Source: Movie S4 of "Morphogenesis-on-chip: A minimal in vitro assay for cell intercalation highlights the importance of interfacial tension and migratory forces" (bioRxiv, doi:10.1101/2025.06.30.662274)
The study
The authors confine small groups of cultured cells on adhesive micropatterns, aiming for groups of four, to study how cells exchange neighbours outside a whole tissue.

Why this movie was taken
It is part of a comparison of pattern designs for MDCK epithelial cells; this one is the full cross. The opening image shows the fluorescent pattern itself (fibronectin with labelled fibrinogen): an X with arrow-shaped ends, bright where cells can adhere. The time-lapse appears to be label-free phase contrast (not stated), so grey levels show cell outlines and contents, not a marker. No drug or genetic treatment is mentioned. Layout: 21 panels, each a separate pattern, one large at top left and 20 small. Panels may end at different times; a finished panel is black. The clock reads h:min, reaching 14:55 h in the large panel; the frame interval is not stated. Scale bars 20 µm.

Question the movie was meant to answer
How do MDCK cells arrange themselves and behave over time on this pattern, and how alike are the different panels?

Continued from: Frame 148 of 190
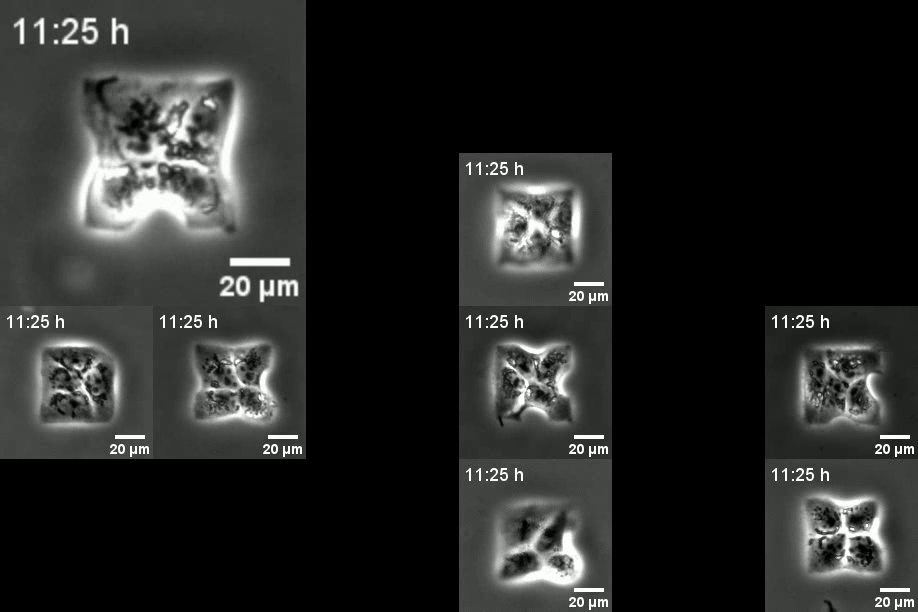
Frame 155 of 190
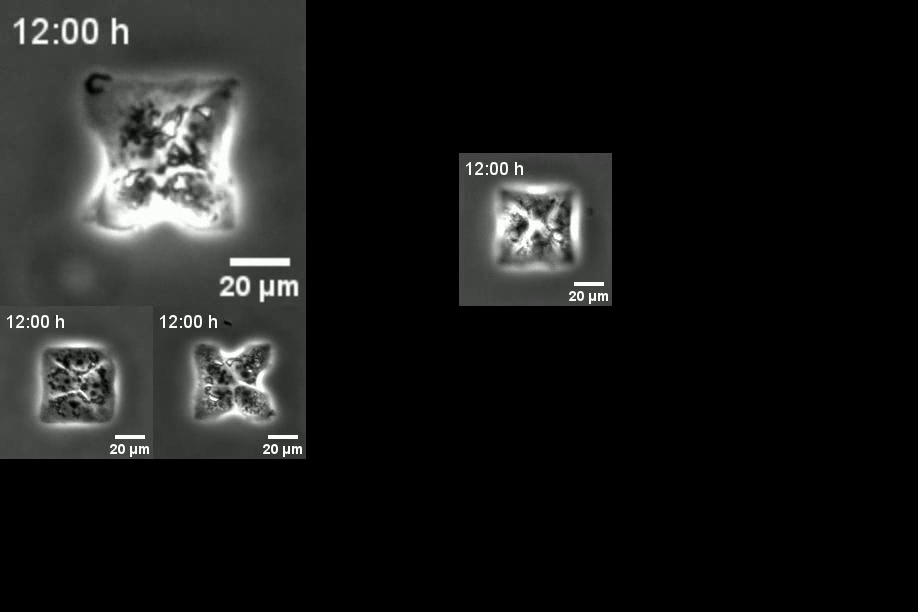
The four MDCK groups still being recorded show the same ligand supporting both persistent and changing layouts. The first third-row group keeps the one-cell-per-side arrangement it has held since about 06:45, its junctions only straightening slightly by 11:55. Its side cells have met across the same central contact all that time, keeping the top and bottom cells apart, so this is a long-lived junction and not the product of a new T1. The second second-row group also keeps one cell per side, making this layout look less exceptional.

In the second third-row group, which has kept one cell per arm for about ten hours, the upper edge arches inward from about 11:40 while all four corners hold, probably because edge contraction outpaces spreading. The large group also draws in at its sides by 12:00, and its lower cells look brighter and more compact, suggesting contraction with thickening.

In the fourth third-row group, the bottom cell's tapering process had shortened to a stub beside the lower-left corner by 11:40, with its left neighbour covering the corner itself, when recording ended.

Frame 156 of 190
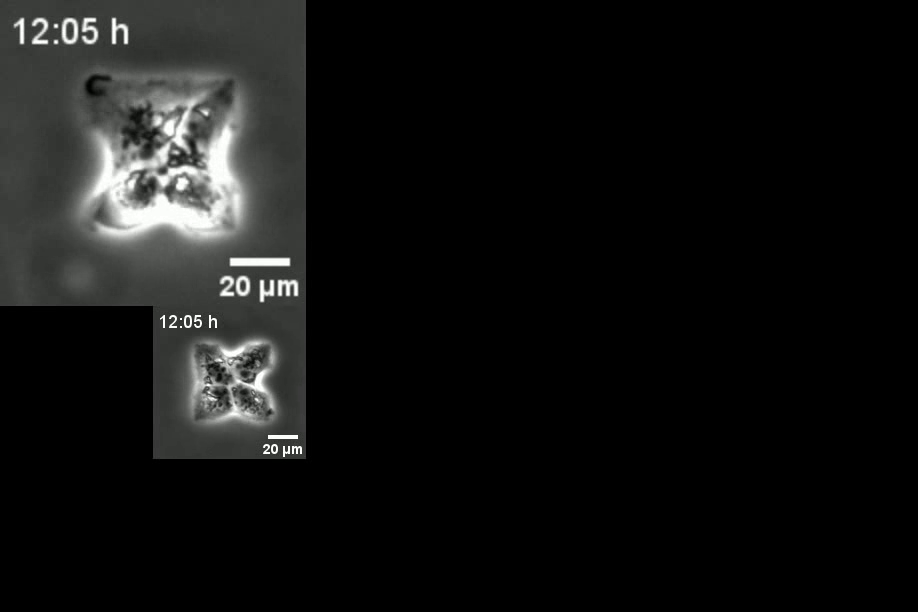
The two MDCK groups still being recorded keep their neighbours and corner grip over these five minutes, while contractile tension probably continues to shape their free edges. In the second third-row group, the four cells keep one arm each and meet near the centre. The upper and right edges stay deeply notched, the right notch leaving only a short contact between the two right-hand cells. Those contacts still hold, so edge retraction has not separated the cells.

In the large group, the side and lower arches persist and the lower cells remain compact with bright rims. The lower-left cell's thick body now stands apart from a thin, flat region reaching its corner, suggesting that the body is drawing inward while its anchored margin holds; one interval cannot show whether it will detach.

The second second-row and first third-row groups both ended their recordings still one cell per side.

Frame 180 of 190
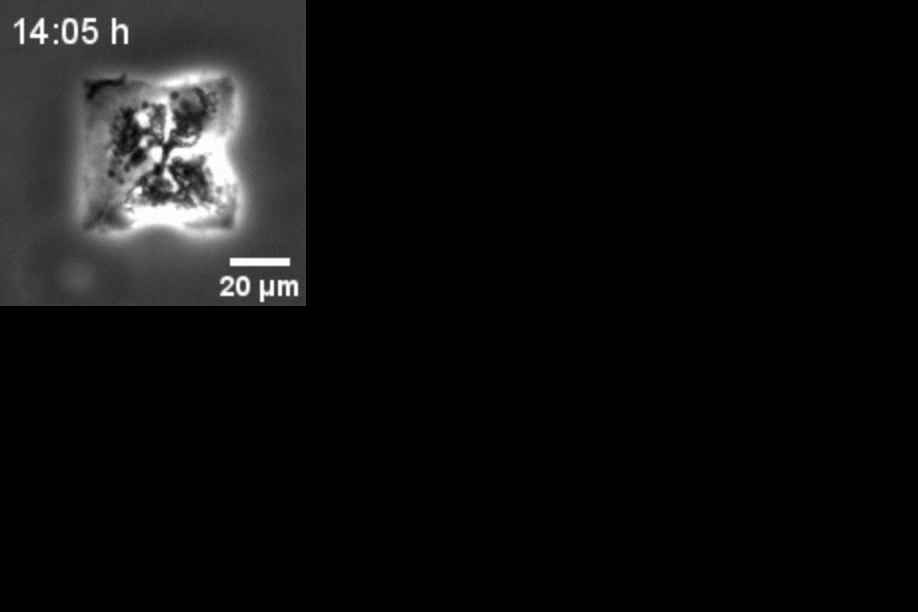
The large MDCK group reassigns its left side from two cells to one. The left arch is still open at 12:25, but by 12:45 a thin, flat sheet continuous with the upper-left cell fills it and reaches the lower corner. The lower-left cell's body stays drawn inward, supporting the retraction I suggested earlier. Its neighbour probably extended a lamellipodium along the vacated arm and took over that grip on the fibronectin. This repeats the downward, counterclockwise spreading seen near 02:40, so the one-cell-per-arm layout is reversible here.

The slower response continues for over an hour: the lower cells crowd together along the bottom, the upper-right cell broadens, and its junction with the left cell becomes more upright. The right notch persists and the bottom arch, briefly shallow at 12:45, reopens, so contractility still dominates those edges. I cannot trace which cells touch at the centre, so no T1 is proven.

The second third-row group's recording ended with its notches deep but its cells still joined.

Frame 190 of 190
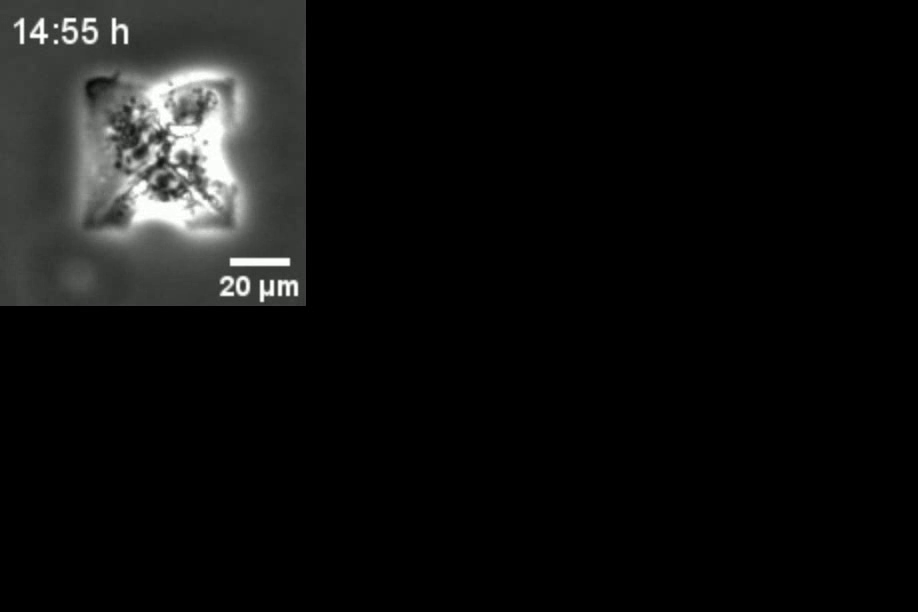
The last MDCK group still being recorded carries its counterclockwise shift further, moving from crowded lower cells toward one cell per side. From about 14:30 the lower-right cell's contents shift up beside the right notch, and by 14:40 the bottom cell forms a wedge bounded by two distinct diagonal junctions along the lower arms. The upper-right cell is now more confined to the top, its junction with the left cell tilting toward the upper left. Each cell has therefore moved one side further round than when the group last had this layout, at 04:00. Coordinated crawling combined with junction tension could produce this, while the right and bottom arches remain, so edge contraction still outweighs spreading there.

A narrow dark strand runs down the centre between the left and right cells. It has been there since about 13:00, when it looked like an extension of the upper-right cell, so top and bottom may still touch through it; which pair meets at the centre cannot be settled, and no T1 is shown in this group.

Across the panels, the same cross supports one-per-arm, one-per-side and diagonal layouts, some held for hours and others interconverting, sometimes by group rotation and in one bottom-row group probably by a T1. The pattern constrains the groups' outline and grip more reliably than their neighbour arrangement.

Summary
Each group is a miniature MDCK epithelium of four cells where they can be counted, gripping a fibronectin cross. Integrin adhesion and lamellipodia normally spread such cells, cadherin junctions hold them together, and actomyosin tension probably curves their free edges inward; none of these molecules is labelled here. At 00:00 the groups were already joined and bridging the non-adhesive gaps. They then rearranged over tens of minutes to hours. The large group turned counterclockwise until about 04:00, back clockwise until about 08:00, and counterclockwise again from about 09:00, including a clear quarter-turn between 09:30 and 10:40; its upper-left cell took over the left side by 12:45. Other groups lost and regained corners, as one second-row group did between 04:40 and 06:00. One third-row group was pulled to a narrow bridge at 09:15 but had drawn back together by 10:35. Many groups reached near four-way meeting points. In the second bottom-row group one contact shrank by about 07:20 and another grew to about 13 µm by 08:40, probably a completed T1; in the fourth third-row group the shrunken contact reopened instead. No cell clearly divided: three cells rounded up and respread in groups that kept four cells, and a fourth stayed round until its recording ended.

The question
The movie answers this partly. The panels are alike in footprint, corner grip, cohesion and cell number, but not in cell arrangement. Frame 59 shows one-per-arm, side-spanning and diagonal layouts together. Frame 122 shows one-per-arm and one-per-side groups on the same cross, and frame 148 shows both again. Some groups are very stable: the second third-row group kept one cell per arm from about 02:00 to 12:25, and the first third-row group kept one cell per side from about 06:45 to 12:00. Others, including the large group (frames 59, 122, 148 and 190), keep changing. The full cross therefore does not impose one arrangement. How often true neighbour exchange occurs stays unanswered: short central contacts are hard to trace in phase contrast, recordings end at different times, and no other pattern is shown.

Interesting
1. Near four-way vertices can last an hour or more, and shrinking a junction does not commit the cells to exchange. The fourth third-row group approached a four-way vertex by about 09:10, stayed near it for about an hour and appears to have reopened the same contact by 10:20, while the second bottom-row group went through. Long-lived fourfold vertices and reversible T1s are known in other epithelia (PMC11500814). I am fairly sure the near four-way state persists, less sure that these are true fourfold contacts. Labelled E-cadherin and laser ablation of individual junctions would test contact and tension.

2. Groups rotate, and the direction can flip. The large group reversed twice; the fifth third-row group made roughly a quarter-turn clockwise between 01:00 and 05:15; the fourth third-row group swung counterclockwise from one cell per arm to one per side. An eighth of a turn is enough to swap these two layouts, so shared polarity may explain many layout changes without a T1. The turning is clear; the cause is a guess. Nuclear tracking with a Rac reporter, with and without Rac inhibition, would test this.

3. In the fifth third-row group, a cell stretched to a narrow bridge rejoined the others, and its tip appears to reach slightly beyond the arrowhead (frame 122). Surviving cadherin contact may guide recovery. Recovery is clear; the mechanism is a guess. Cadherin imaging and calcium chelation during stretching would test it.

